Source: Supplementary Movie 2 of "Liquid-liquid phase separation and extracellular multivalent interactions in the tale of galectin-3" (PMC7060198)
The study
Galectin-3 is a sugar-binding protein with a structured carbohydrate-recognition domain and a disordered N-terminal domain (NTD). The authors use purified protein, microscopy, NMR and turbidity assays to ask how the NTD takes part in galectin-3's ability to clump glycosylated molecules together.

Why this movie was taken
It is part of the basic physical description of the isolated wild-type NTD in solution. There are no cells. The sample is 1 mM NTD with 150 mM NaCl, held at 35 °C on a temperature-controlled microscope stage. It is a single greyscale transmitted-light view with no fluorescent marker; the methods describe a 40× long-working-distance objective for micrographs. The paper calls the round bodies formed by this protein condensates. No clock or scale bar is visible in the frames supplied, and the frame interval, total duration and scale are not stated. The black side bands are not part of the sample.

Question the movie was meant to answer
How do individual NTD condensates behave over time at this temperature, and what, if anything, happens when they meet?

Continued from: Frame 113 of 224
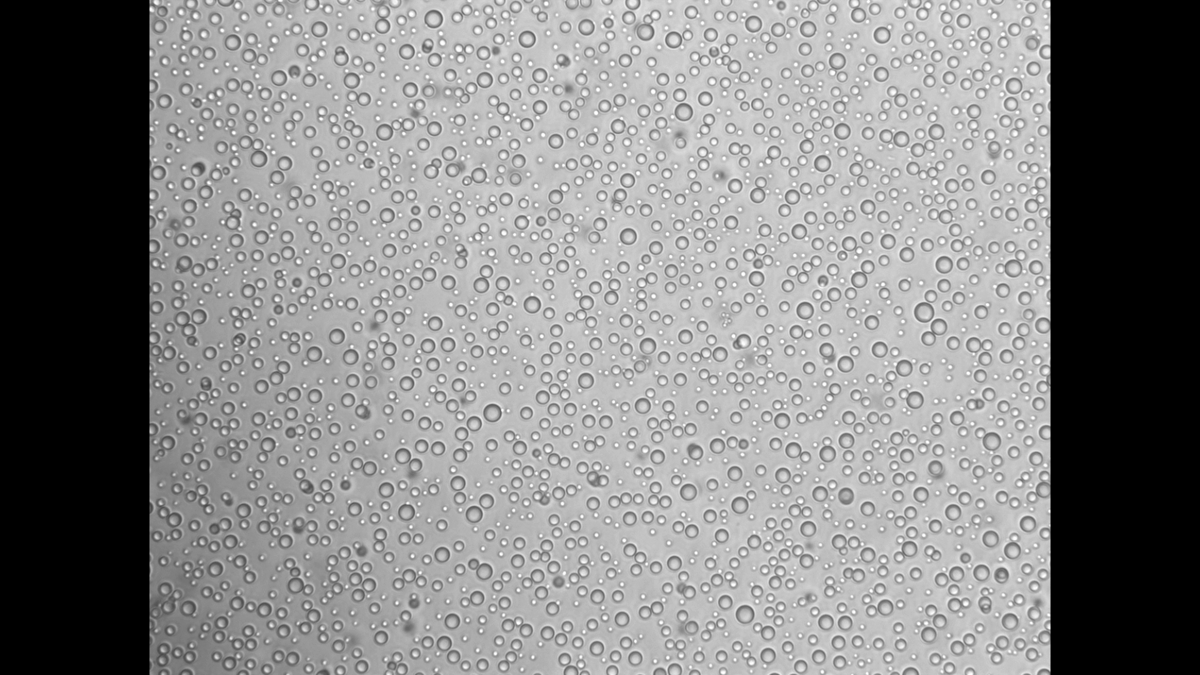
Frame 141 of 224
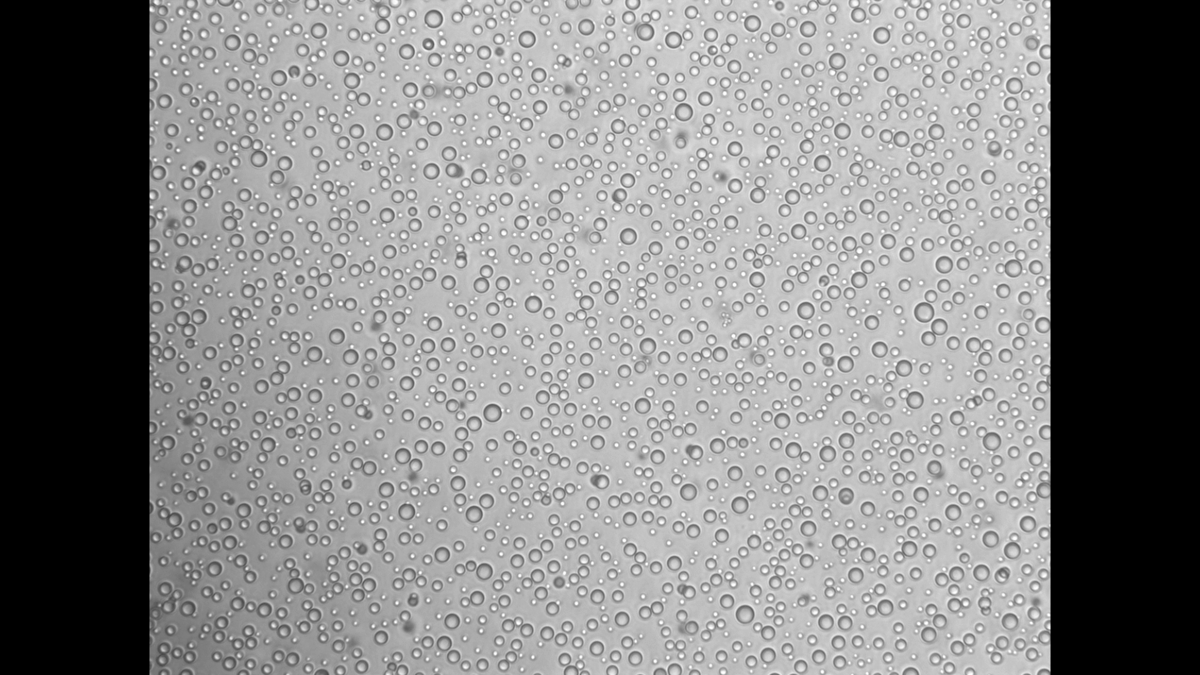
The condensates go on fusing, with about ten mergers in two real steps, most of them in the first. In the first, two crisp pairs in the left half and one above the middle each become a single larger sphere centred between the old partners. In the second, two touching condensates just below the middle and a pair toward the upper right do the same. The partners had mostly been settled side by side, so these late mergers rely on drainage or slight creep between neighbours more than on newcomers. The products are round when first seen, as a liquid pulled by interfacial tension would be.

Suspended N-terminal domain bodies still drift or sharpen. In the upper left, one dark body slides onto the edge of a larger settled sphere without joining it, so that contact may be only overlap in depth. Blurred bodies are now fewer than at the start, and the supply of newcomers is probably falling.

Most settled condensates keep their size and place, including the largest and its neighbour, and I see no shrinkage of isolated small bodies that would point to ripening.

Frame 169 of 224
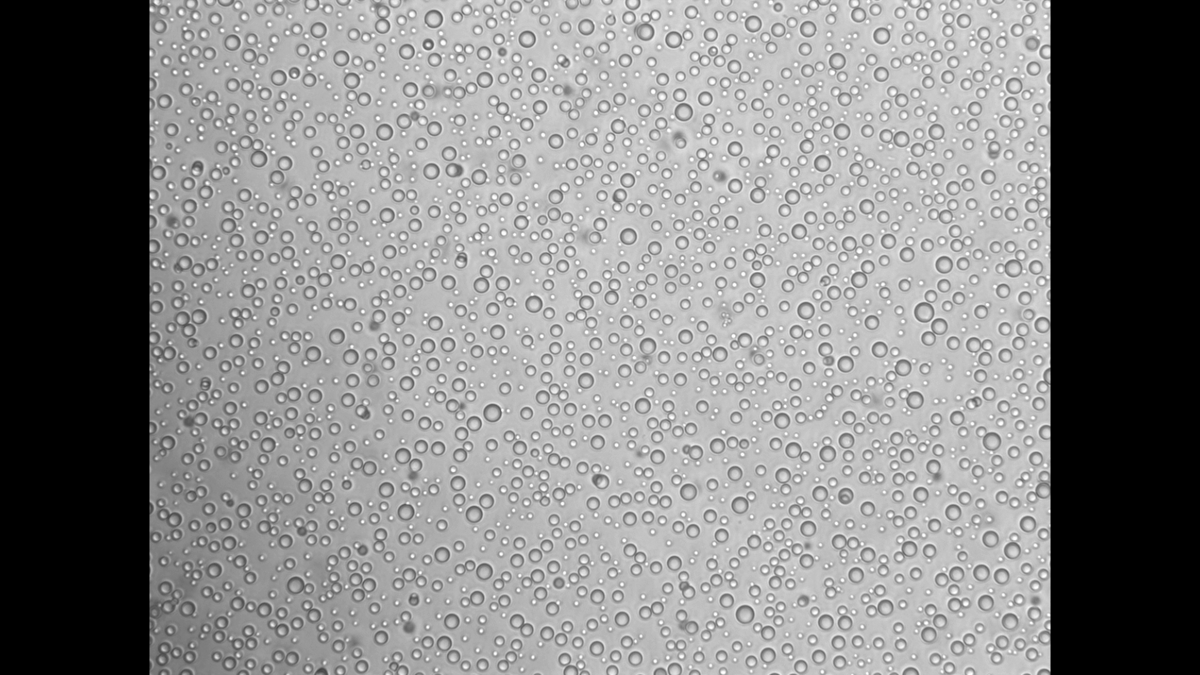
The N-terminal domain phase coarsens in the first of two real steps and then nearly rests. In that first step at least five mergers appear. In the lower left, a large condensate takes up its small neighbour and becomes one bigger, smooth sphere; just right of the middle, two crisp, touching bodies become one; and toward the lower right edge, a stacked, dark-edged group and a separate overlapped body each give way to one clean, round outline. The size gains fit pooling of liquid protein followed by tension-driven rounding too fast to be recorded.

The second step brings no merger I am confident of, the quietest real change so far. Blurred bodies drift or sharpen only slightly, so few newcomers are reaching the layer, and settled neighbours that have not yet merged hardly move. This pause fits a shortage of new contacts and does not need the protein to have stiffened.

Most settled condensates, including the largest and its neighbour, hold their size and place. Small isolated ones persist, so ripening remains unsupported.

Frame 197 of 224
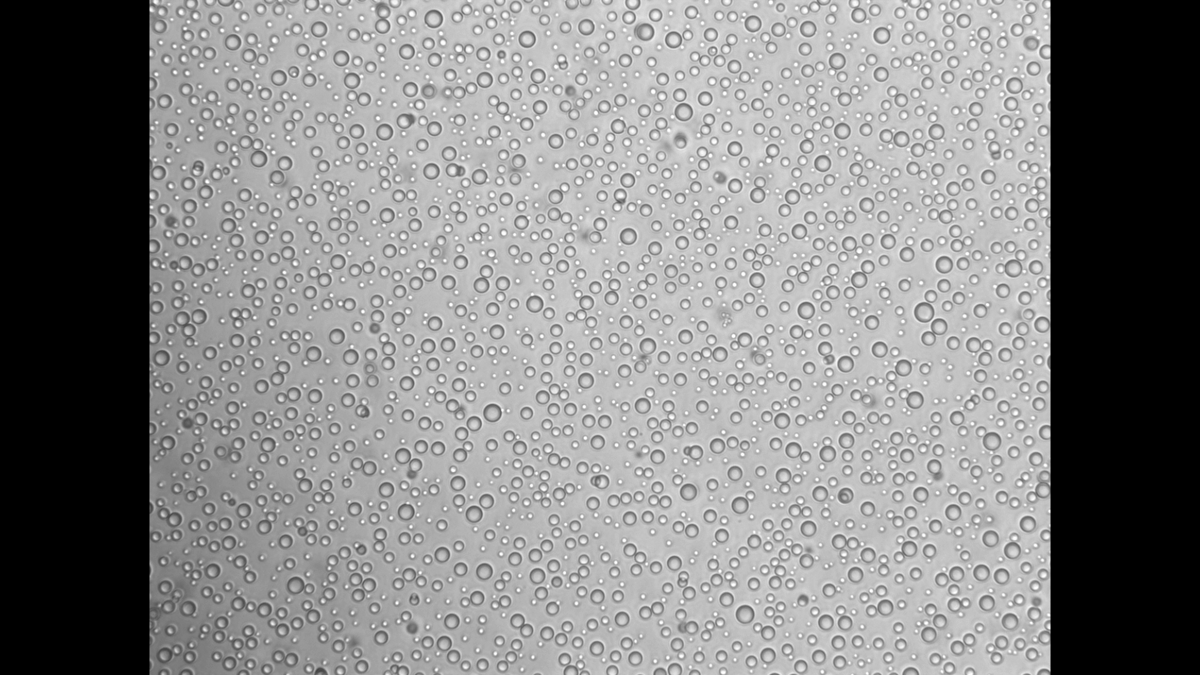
The N-terminal domain phase resumes coarsening by fusion, with at least ten mergers over two real steps. In the first, left of centre in the upper half, a small condensate with a dark, overlapping partner becomes one smooth, slightly larger sphere, which stays round in the next. In the lower right, two settled condensates whose rims had touched since at least frame 113 finally become one. Contact can therefore last through many images before fusion, as expected if a thin film of dilute solution must first drain. In the second step, near the left edge, two close, crisp-rimmed condensates give way to one larger body between their old positions, and several more settled pairs in the left half do the same. No neck is caught in any case, so the wait lies before fusion and the flow afterwards is fast by comparison.

Other contacts only rearrange. In the upper part of the field, a dark body moves around the rim of a settled sphere without joining it, and below the middle, an overlapped pair opens into two outlines. A few suspended bodies darken or sharpen, so slow settling continues.

Most condensates, including the largest and its neighbour, keep their size and place, and small isolated ones persist, still giving no sign of ripening.

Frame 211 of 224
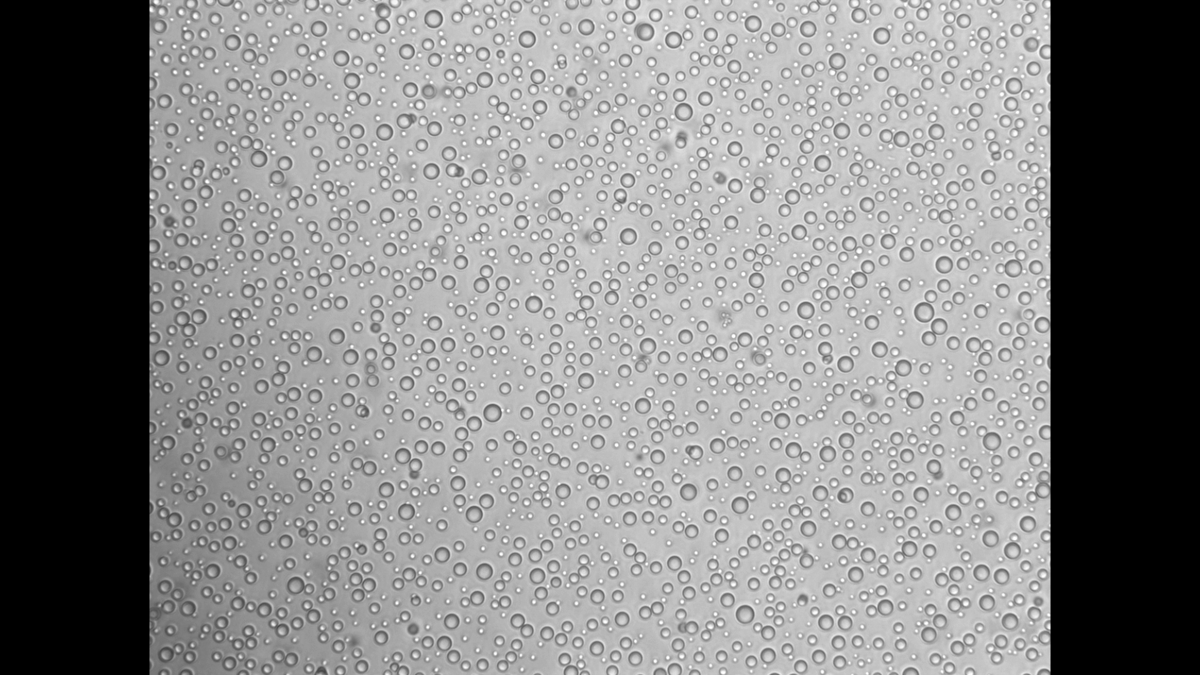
The N-terminal domain condensates still fuse at the last real step, so the phase remains liquid to the end of the record. At least four pairs merge. Just below and left of the centre, two crisp, touching condensates become one larger sphere, and farther down two more of similar size do the same. To the right, a small overlapped body joins its neighbour, and in the left half a condensate grows as a smaller one beside it disappears. Each product is round when first seen.

Suspended bodies change little: several dark ones, including one in the upper middle, shift or sharpen by less than their own width, as slow settling or Brownian motion would produce. Low in the field, a dark-edged overlapped pair now reads as one clean body, which could be a shift in depth as easily as a merger.

Nearly all other settled condensates keep their size and place, including the largest and its neighbour. With fewer suspended bodies left and settled ones hardly moving, contacts and their drainage probably limit coarsening, not a loss of fluidity. Small isolated bodies persist, so ripening remains unsupported.

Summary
Galectin-3's disordered N-terminal domain, alone in salt solution at 35 °C, is already separated at frame 1 into well over a thousand round, protein-rich condensates in a more dilute solution. No glycan or carbohydrate-recognition domain is present, so tail–tail contacts must suffice; they are probably weak and multivalent. In other work, replacing the tail's tryptophans and tyrosines with glycine disrupts galectin-3 phase separation, and a charge-depleted tail condenses reversibly on warming [PMC11538691]. The study's first movie likewise shows this domain dissolving at 15 °C and condensing again on warming.

The movie consists of sixteen images, each held for fourteen frames, with no clock, so only frame numbers can be used. Close or overlapping bodies are replaced by single, larger round ones at every real step from frame 15 to frame 211 except the one at frame 169, more than seventy in all. Meanwhile dark, out-of-focus condensates settle into the shared plane, probably near the glass, and about half as many remain suspended at the end. The phase therefore coarsens by fusion, while most settled condensates keep their size and place.

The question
The movie largely answers it. Individual condensates stay round; suspended ones settle or drift slightly, while most settled ones barely move. When they meet, many fuse into a larger sphere, as liquid droplets do. The best evidence is crisp, settled pairs, for example at frames 57, 113, 127 and 211, whose product lies between the partners, has roughly their pooled volume and is as round as unfused neighbours in the first image that shows it. Not every contact fuses: many touching pairs last to the end, and some overlaps open because the bodies lay at different depths. No neck or rounding is recorded, so fusion is faster than the unknown image interval, and its speed and the condensates' viscosity cannot be measured.

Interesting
First, contact and fusion can be far apart in time. At least 39 of 87 pairs whose rims touch at frame 1 are still two bodies at frame 211, and one pair touches from at least frame 113 before merging at frame 183. A slowly draining film, surface charge or a difference in depth could delay them. The largest condensate and its neighbour, which never merge, are not good evidence of this, because their rims stay farther apart than those of pairs that fuse. Confocal imaging of labelled protein and optical tweezers at varied salt would test this.

Second, isolated small condensates that can be followed from frame 1 to frame 211 change in size by well under 1% on average, so growth depends on encounters far more than on Ostwald ripening. I am fairly confident for this record, given its unknown duration. Tracking isolated diameters over hours, with a known time scale, would test it further.

Third, settled condensates are still yet fluid. Their typical net shift over the whole movie is only about 2% of a diameter, across fifteen independent steps in which suspended bodies visibly move, so weak adhesion to the glass is likely. Yet fusing pairs are pulled to about their shared centre, so they are not firmly pinned. Tracking on passivated and bare glass, side-view contact angles, and fluorescence recovery after photobleaching would separate adhesion from internal stiffness.

